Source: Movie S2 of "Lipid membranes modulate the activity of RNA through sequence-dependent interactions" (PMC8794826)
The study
The authors use cell-free mixtures of RNA and synthetic lipid vesicles to ask whether RNA binds to membranes, which membrane and RNA properties matter, and whether this affects the activity of a ribozyme (a catalytic RNA).

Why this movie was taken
It is the cooling half of a temperature experiment; the companion Movie S1 is the heating half. It shows a giant unilamellar vesicle of DOPC and DPPC (1:1) with a mixture of random 40-nucleotide RNAs, in buffer with calcium and magnesium. There are no cells. The membrane dye DiD (apparently magenta) labels liquid membrane and is excluded from gel (solid-like) membrane. SybrGold (apparently green) stains the RNA; the colours are inferred from the frames. Single merged panel. The printed label is temperature, not time, running from 36 °C to 20 °C. The stated rate is about 3.4 °C/min, with camera images of each channel repeated every 5 s. Scale bar 5 µm.

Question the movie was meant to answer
Does the distribution of the membrane dye and of the RNA on the vesicle change as temperature falls, and if so, at what temperature and where?

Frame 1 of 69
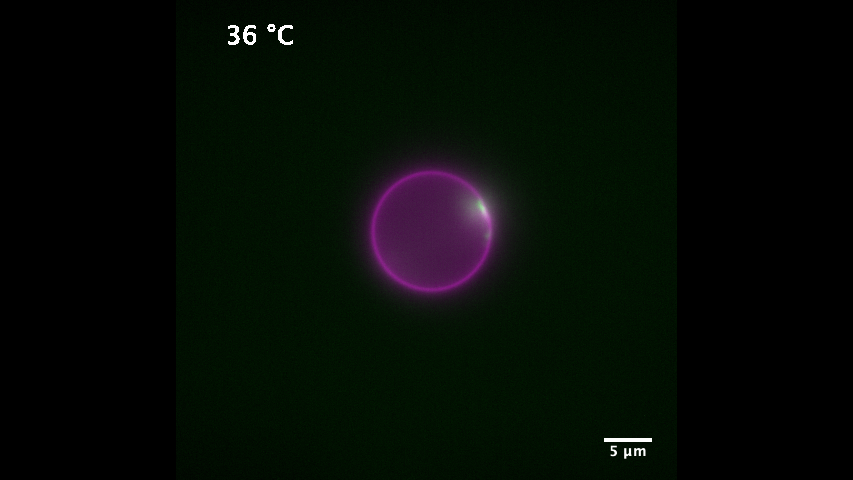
The system is a cell-free membrane: one giant vesicle, about 12 µm across, whose bilayer mixes DOPC, with kinked unsaturated chains that stay fluid, and DPPC, with straight saturated chains that can pack into an ordered gel. DPPC alone freezes near 41 °C, and dilution with DOPC lowers that point (PMC10146409). Both lipids carry zwitterionic phosphocholine headgroups, so RNA has little net charge to attract it. From other work, divalent metal ions can bridge nucleic-acid phosphates to lipid phosphates (PMC3614652), and gel bilayers bind RNA better than fluid ones (PMC12113313). Cooling therefore tests whether gel formation, reported by DiD exclusion, recruits RNA, reported by SybrGold.

At 36 °C the membrane appears to be a single fluid phase, since DiD forms a smooth, unbroken ring with no dark gaps; domains below optical resolution cannot be ruled out. Most of the ring carries only a very faint SybrGold trace, which could be weak binding or leak-through of DiD. The exceptions are one bright SybrGold patch on the vesicle's edge, with a fainter spot beside it, and a much weaker, blurred glow on the opposite side. DiD is brighter, not depleted, at the bright patch, which argues against a gel domain. It is probably an RNA–lipid aggregate, perhaps bridged by divalent ions and left from earlier heating: in the companion heating movie, a DiD-bright, RNA-rich patch is present at about 33–34 °C, after the DiD gaps have closed. The diffuse signal across the interior is probably out-of-focus membrane, not lumenal dye.

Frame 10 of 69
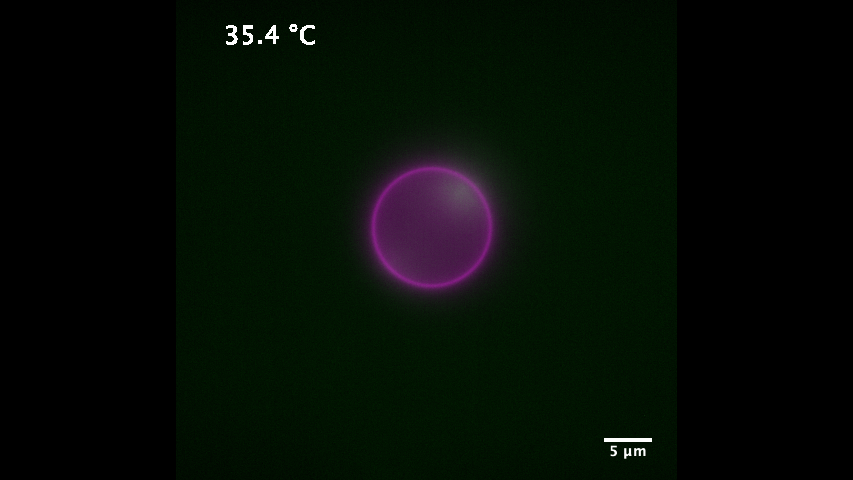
The membrane stays in a single fluid phase. The sample sits at 36 °C for most of this interval and cools by only about 0.6 °C at the end, and DiD still forms an unbroken ring with no excluded areas. No new RNA binding is detectable around the rest of the vesicle.

The RNA–lipid aggregate, however, is mobile. It shifts about 2–4 µm along the vesicle's edge, then blurs and appears to lie inside the outline, as expected if it has moved onto the membrane above or below the focal plane. The fainter spot also leaves view early on. A micrometre-sized patch could diffuse this far in a fluid bilayer within the roughly 45 s elapsed. Rotation of the whole vesicle about the viewing axis is less likely, because the weak glow on the opposite side stays in place while the aggregate moves, though that glow may not belong to the vesicle. The weaker SybrGold signal probably reflects defocus rather than RNA release, although partial loss cannot be excluded. Extra DiD signal near the patch as it moves still argues against a gel domain.

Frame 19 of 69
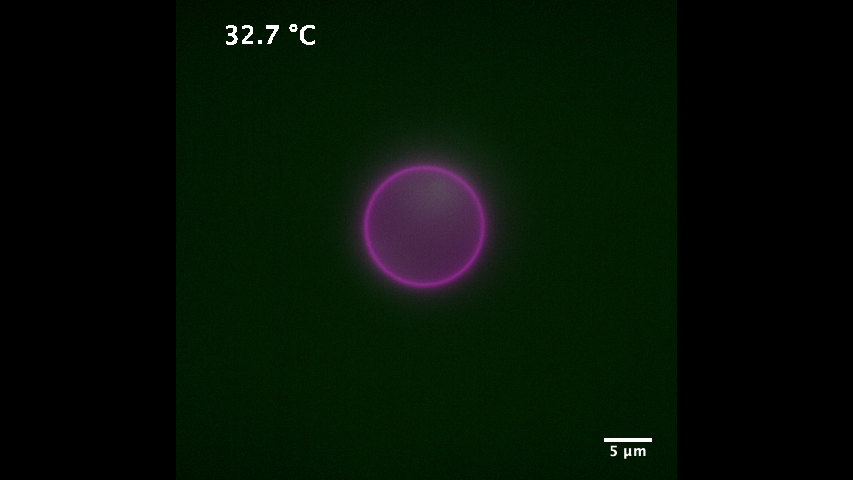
The bilayer is still fluid at 32.7 °C. Another 2.7 °C of cooling has not produced visible gel: DiD forms a continuous ring with no excluded segments, and the vesicle keeps its size and round shape. From other work, DOPC/DPPC bilayers of this composition hold gel and fluid side by side at 22 °C (PMC10146409), and in the companion heating movie the DiD gaps close at about 31.5 °C, so the membrane is probably nearing its transition. DPPC clusters too small to resolve could already be forming and dissolving, but this movie cannot show them.

RNA likewise shows no new binding along the ring. The SybrGold level does rise as cooling proceeds, by about 60% from the 36 °C level, but it rises in the surrounding medium as well, probably because the dye on dissolved RNA brightens in the cold, so it does not indicate recruitment to the membrane. The existing RNA–lipid aggregate drifts slowly around the vesicle and becomes more diffuse, probably by moving further from focus. Cooling alone, without visible gel, has therefore not detectably increased RNA binding.

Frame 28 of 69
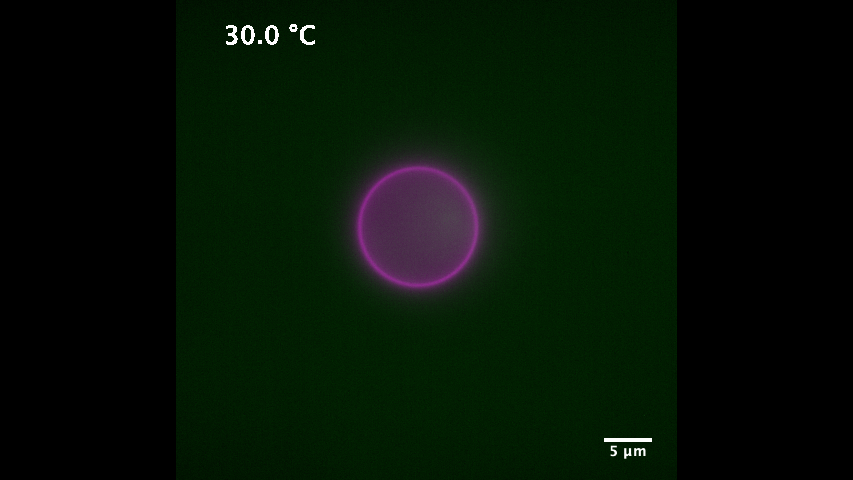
The membrane is still almost entirely one visible fluid phase at 30.0 °C. DiD forms a continuous ring with no lasting gap, and the blurred signal from membrane above and below focus shows no clear dark patch. One possible forerunner appears at 30.6 °C, when DiD dips by about 5% over less than 1 µm, followed 5 s later by a small SybrGold spot in the same place; both then vanish, and the spot lies close to the glow of the aggregate, so it is only a hint of a short-lived domain. The absence of stable gel does not show that the fluid phase is still the stable one: in the companion heating movie DiD gaps last to about 31 °C, so this bilayer may be cooled somewhat below its equilibrium transition, waiting for an ordered DPPC cluster large enough to grow.

RNA has not lastingly bound to the rest of the membrane; the SybrGold level in the medium flickers and creeps upward with cooling. The out-of-focus RNA–lipid aggregate moves another few micrometres around the vesicle, about 50° from its earlier position, mostly in one shift near 31 °C, and its glow weakens. That movement fits diffusion in a fluid bilayer, but whole-vesicle rotation remains possible, so it does not independently prove fluidity.

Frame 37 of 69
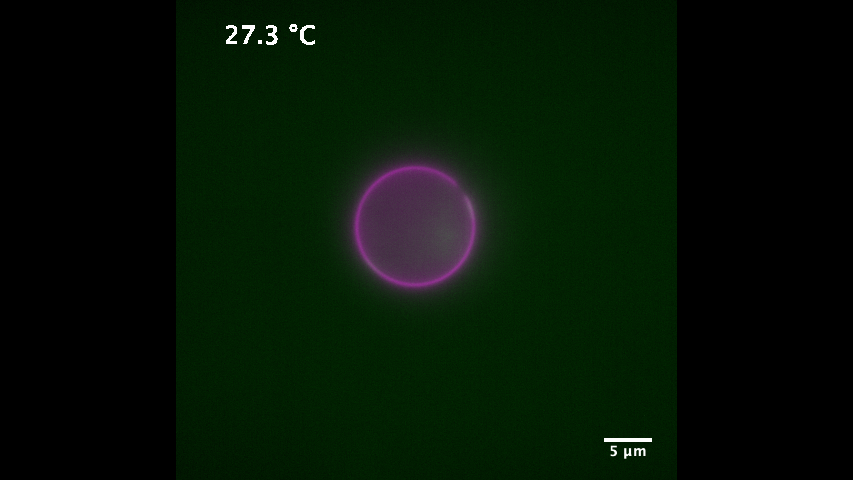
The membrane is now probably separating into two phases, with DPPC packing into gel while DOPC-rich membrane stays fluid. From 29.7 to 28.5 °C DiD dips by only 5–10% in small, short-lived spots; at 28.2 °C it shows its first clear gaps, on two nearly opposite sides. By 27.3 °C one gap spans about 2 µm and has lost about a third of the ring signal; the vesicle stays round, so a large open pore is unlikely.

RNA gathers on the ring over the same interval. SybrGold rises slightly at the weak DiD dip seen at 29.4 °C, forms a clear streak at 28.8 °C, and at 28.2 °C marks patches at or beside both DiD gaps. From 27.6 °C a third patch, about 2 µm long and also low in DiD, holds its place on the side opposite the main streak. The two onsets are too close to say which came first. The old aggregate still glows out of focus, so it cannot explain all these patches.

RNA probably binds the gel, perhaps because divalent ions bridge it better to tightly packed headgroups. Yet at 27.3 °C the brightest streak lies beside the DiD gap, not in it. If SybrGold was exposed before DiD, streak and gap follow one path along the ring from frame to frame, as expected for a small domain drifting in fluid membrane; binding at the domain boundary is another possibility.

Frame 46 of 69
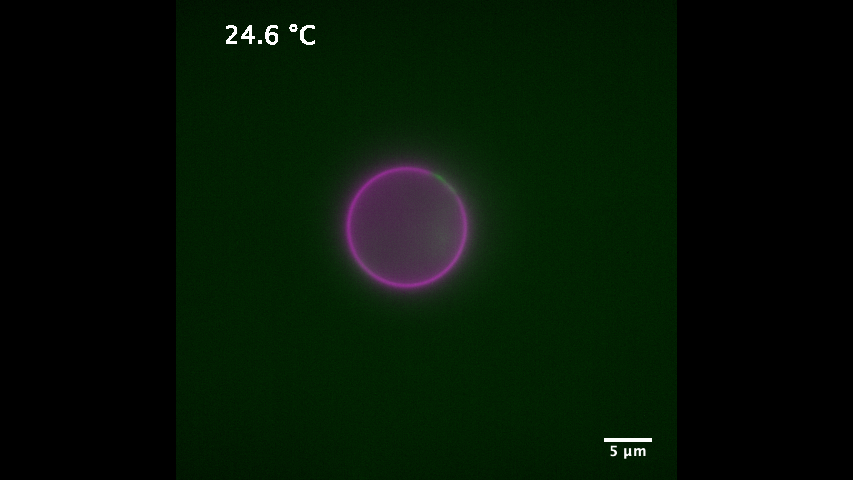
The DPPC-rich gel now appears to be the membrane that holds RNA. At 24.6 °C, a SybrGold arc about 3.5 µm long lies within a stretch where DiD is depleted. A second, fainter RNA patch, about 2.5 µm long, stays in nearly the same place on the opposite side throughout, where DiD is roughly 10–15% lower at its clearest. The rest of the ring keeps its DiD and ends with no clear RNA signal. This overlap favours binding across the gel surface over binding only at its boundary, and makes the earlier offset more likely to come from domain movement between exposures.

Not every RNA-bearing patch stays. A third one, also low in DiD at 27.0 and 26.7 °C, is gone from the focal plane by 26.1 °C. The main streak drifts a little further along the ring, then lengthens to about 3 µm at 25.8 °C and keeps its place. That could be one slow domain or several joining or passing through. DiD partly overlaps the RNA at 25.5 °C, perhaps because of movement or a domain crossing the focal plane obliquely.

Further cooling should move more DPPC into gel, but one optical slice cannot measure its total area. The blurred internal SybrGold glow stays nearly in place, so whole-vesicle rotation alone is an unlikely cause of the patch movements.

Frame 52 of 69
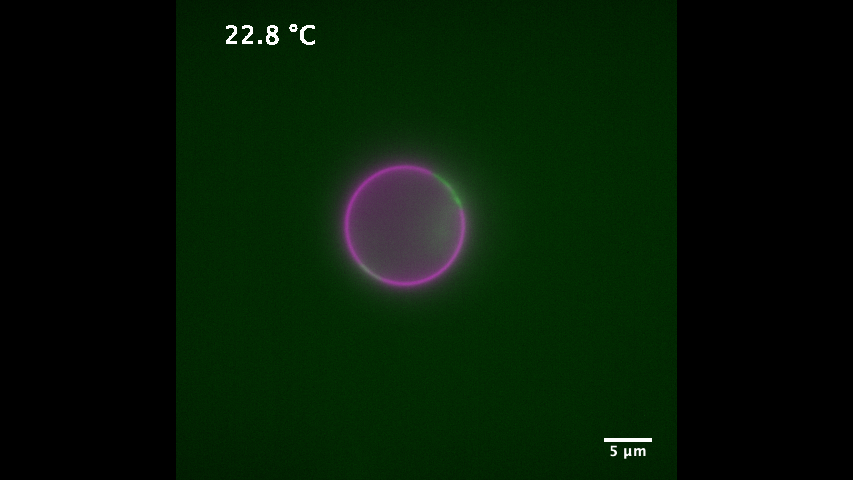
The gel region holding RNA now occupies a longer, more stable part of the vesicle's cross-section. Between 24.6 and 24.3 °C the SybrGold arc lengthens from about 3.5 to nearly 5 µm, then changes little down to 22.8 °C. DiD is depleted along nearly the whole arc, which strengthens the case that RNA binds across the gel surface. Its uneven brightness suggests uneven RNA coverage or several gel domains lying side by side.

Growth in one step rather than steadily suggests that a domain moved into focus or met a neighbour, although further DPPC freezing probably contributes. The arc then keeps its place, perhaps because large solid domains diffuse slowly or hinder one another.

The fainter RNA patch on the opposite side brightens and lengthens to about 3 µm in the same step at 24.3 °C, which suggests that the whole vesicle or the focal plane shifted slightly at that moment. It then drifts roughly 2 µm along the ring while the large arc stays put, so domains can still move separately through fluid membrane. DiD is only partly reduced there, probably because this domain is small or only partly in focus.

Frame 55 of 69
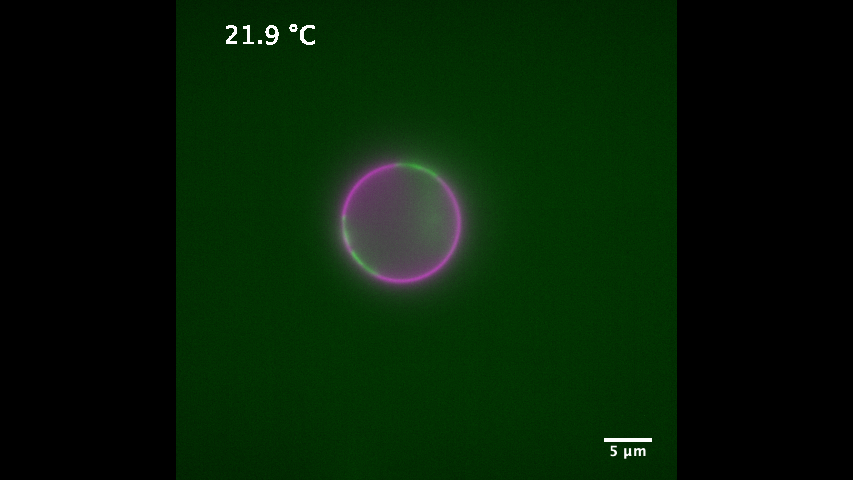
RNA now covers more of the vesicle's cross-section, and it remains confined to stretches where DiD is depleted, probably gel. Opposite the large arc, the faint patch brightens and, by 21.9 °C, becomes two adjoining RNA-bearing segments. Together with the large arc, they raise RNA coverage from about 7 to 12 µm of the ring. DPPC freezing probably contributes, but domains entering focus could too. DiD lingers in the left-most segment, suggesting a partly filled or tilted domain.

The large arc keeps its length of nearly 5 µm but travels about 3.5 µm along the ring, so its earlier stillness did not mean it was immobilised. At 22.2 °C its RNA lags the DiD gap along its direction of travel, and the opposite patch shows an offset in the same rotational sense. This supports movement between successive exposures over binding at the boundary. The blurred internal glow shifts slightly the same way, so whole-vesicle rotation probably contributes, although the opposite patch does not follow a simple shared rotation throughout.

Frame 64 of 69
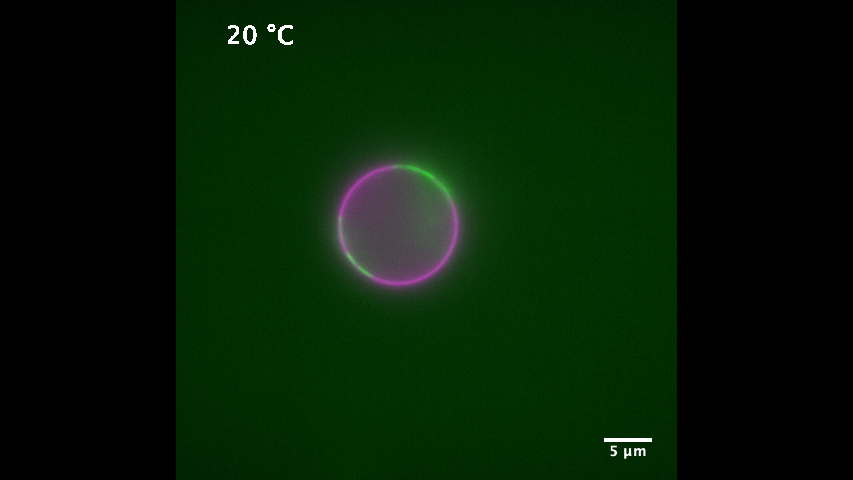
Gel-bound RNA now occupies its longest single stretch of the ring, probably because another RNA-coated gel domain has joined or come to lie beside the large one. The large arc holds its place and its length of nearly 5 µm down to 20.1 °C. Once 20 °C is reached, it extends at one end to about 7 µm. DiD starts to fall in the added stretch first, while RNA there is still weak; over the next 5–10 s RNA brightens as DiD falls further. That order fits a domain arriving between the SybrGold and DiD exposures, so it need not mean that gel was there before its RNA. A blurred SybrGold glow lay just inside that edge beforehand, so a domain was probably close to focus already. Arrival by drift or tilt explains the sudden extension better than new freezing alone, although DPPC may still be ordering.

On the opposite side, the lower segment remains rich in RNA and poor in DiD. Its neighbour loses some of its RNA signal within about 10 s, by 21.3 °C, while its DiD recovers to 80–90% of the fluid ring, and then both hold steady. That domain has probably slipped partly out of focus, though RNA loss is possible. DiD-rich membrane still gains no clear RNA, so recruitment remains specific to probable gel.

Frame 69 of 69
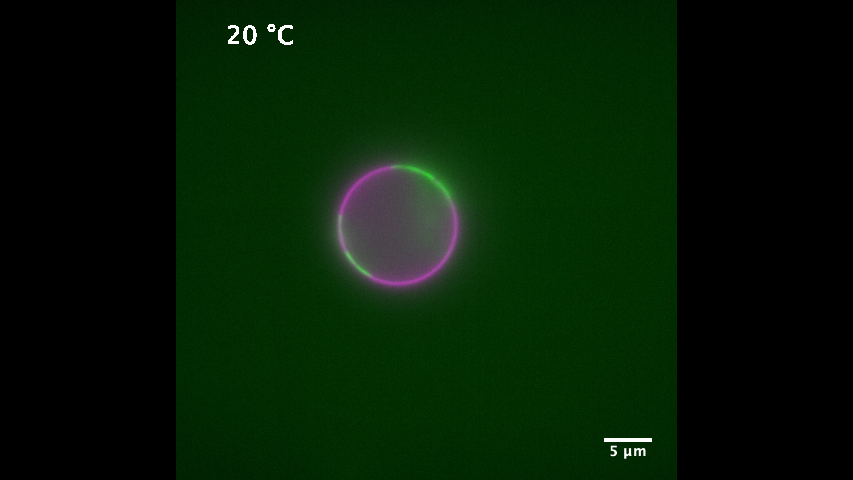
With the temperature held at 20 °C, the membrane keeps its fluid and probable gel regions, and RNA stays on the gel. Over about 25 s the large RNA-bearing arc remains near 7 µm, the opposite segments barely shift, and the DiD gaps neither lengthen nor deepen, so no further freezing is detectable in this slice. RNA signal on the gel nevertheless creeps up by about 8% on both sides while the DiD-rich ring stays level, which could be slow further binding or a small focus change. Large solid domains probably move slowly or hinder one another, though earlier pauses ended in movement.

Now that the domains are nearly still, RNA lines up with the DiD gaps without a clear offset. This supports motion between exposures as the cause of the earlier mismatches. The segment with moderate RNA and nearly full DiD also persists, so motion alone cannot explain it; a tilted domain or unresolved gel–fluid mixture is more likely.

Across this cooling run, RNA recruitment became clear near 29 °C, at about the same time as probable gel formation, and later stayed with the gel rather than spreading over the cold membrane. A vesicle without RNA would be needed to exclude SybrGold itself favouring gel.

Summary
This cell-free system couples lipid packing to RNA binding. Above the transition, DOPC and DPPC mix in a fluid bilayer; on cooling, DPPC packs into gel, which excludes DiD and holds RNA, probably through calcium and magnesium bridges to phosphocholine headgroups. From 36 to 30 °C (0 to about 135 s), DiD stayed continuous apart from one brief 5% dip at 30.6 °C, and lasting RNA signal came only from a pre-existing aggregate that moved out of focus and a weaker blurred glow opposite it. Weak DiD dips flickered from 29.7 °C, a clear RNA streak appeared at 28.8 °C (155 s), and clear DiD gaps with RNA at or beside them at 28.2 °C (165 s). By 24.6 °C (225 s), RNA lay over a DiD-depleted arc of about 3.5 µm, with a smaller RNA patch holding its place on the opposite side since 27.6 °C. The arc reached nearly 5 µm at 24.3 °C, and opposite segments strengthened by 21.9 °C (270 s). At 20 °C (from about 305 s), the arc extended to about 7 µm and then held to the end (340 s). Its stepwise growth probably combines DPPC freezing with domains drifting into focus or meeting.

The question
Yes, both distributions change. Faint changes in both dyes begin near 29.5 °C; RNA on the ring is clear from 28.8 °C and DiD gaps from 28.2 °C. RNA then occupies DiD-depleted, probably gel, membrane, while DiD-rich membrane gains no clear RNA. Frames 1–25 show the uniform state, 29–34 the onset, and 46, 55 and 69 the matched pattern. The movie answers where clearly, but the temperature only partly: one optical slice can miss early domains, nucleation may lag during cooling, and the thermometer may not match the vesicle exactly. SybrGold background in the medium also rises about 2.7-fold during the run, which could ease detection but cannot explain the local pattern. The companion heating movie shows the reverse: DiD gaps close by about 31.5 °C and most RNA signal is lost by 36 °C. Causation and binding mechanism remain untested without RNA-free, calcium-free and all-fluid controls.

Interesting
1. Clear DiD gaps opened at 28.2 °C on cooling, but in the heating movie they closed only at about 31.5 °C, and weak, flickering dips came between about 30 and 28.5 °C. Gel may need to nucleate from a supercooled fluid, or the thermometer may lag the vesicle in both directions. Confidence is moderate that the difference is real, low on its cause. Test by repeating both ramps at slower rates, with holds between 32 and 28 °C, and with and without RNA.

2. One segment kept moderate RNA with 80–90% of the fluid ring's DiD through the final hold. It could be a tilted domain, an unresolved gel–fluid mixture, or gel in only one leaflet. I am confident that it persists, but not why. Test with optical sectioning, a packing-sensitive dye, and leaflet-selective quenching.

3. An RNA-rich aggregate sat on DiD-bright membrane at 36 °C, so some RNA associates with membrane without visible gel. In the heating movie, RNA persisted in one patch after the DiD gaps closed, and DiD there became up to twice as bright as the ring at about 33–34 °C. Gel-bound RNA may therefore gather lipid into a divalent-ion-bridged cluster as its gel melts; adhering debris is the alternative. Confidence is moderate that it is not gel, and low on its identity. Test by adding EDTA or RNase at 36 °C and surveying many vesicles, including unheated ones.

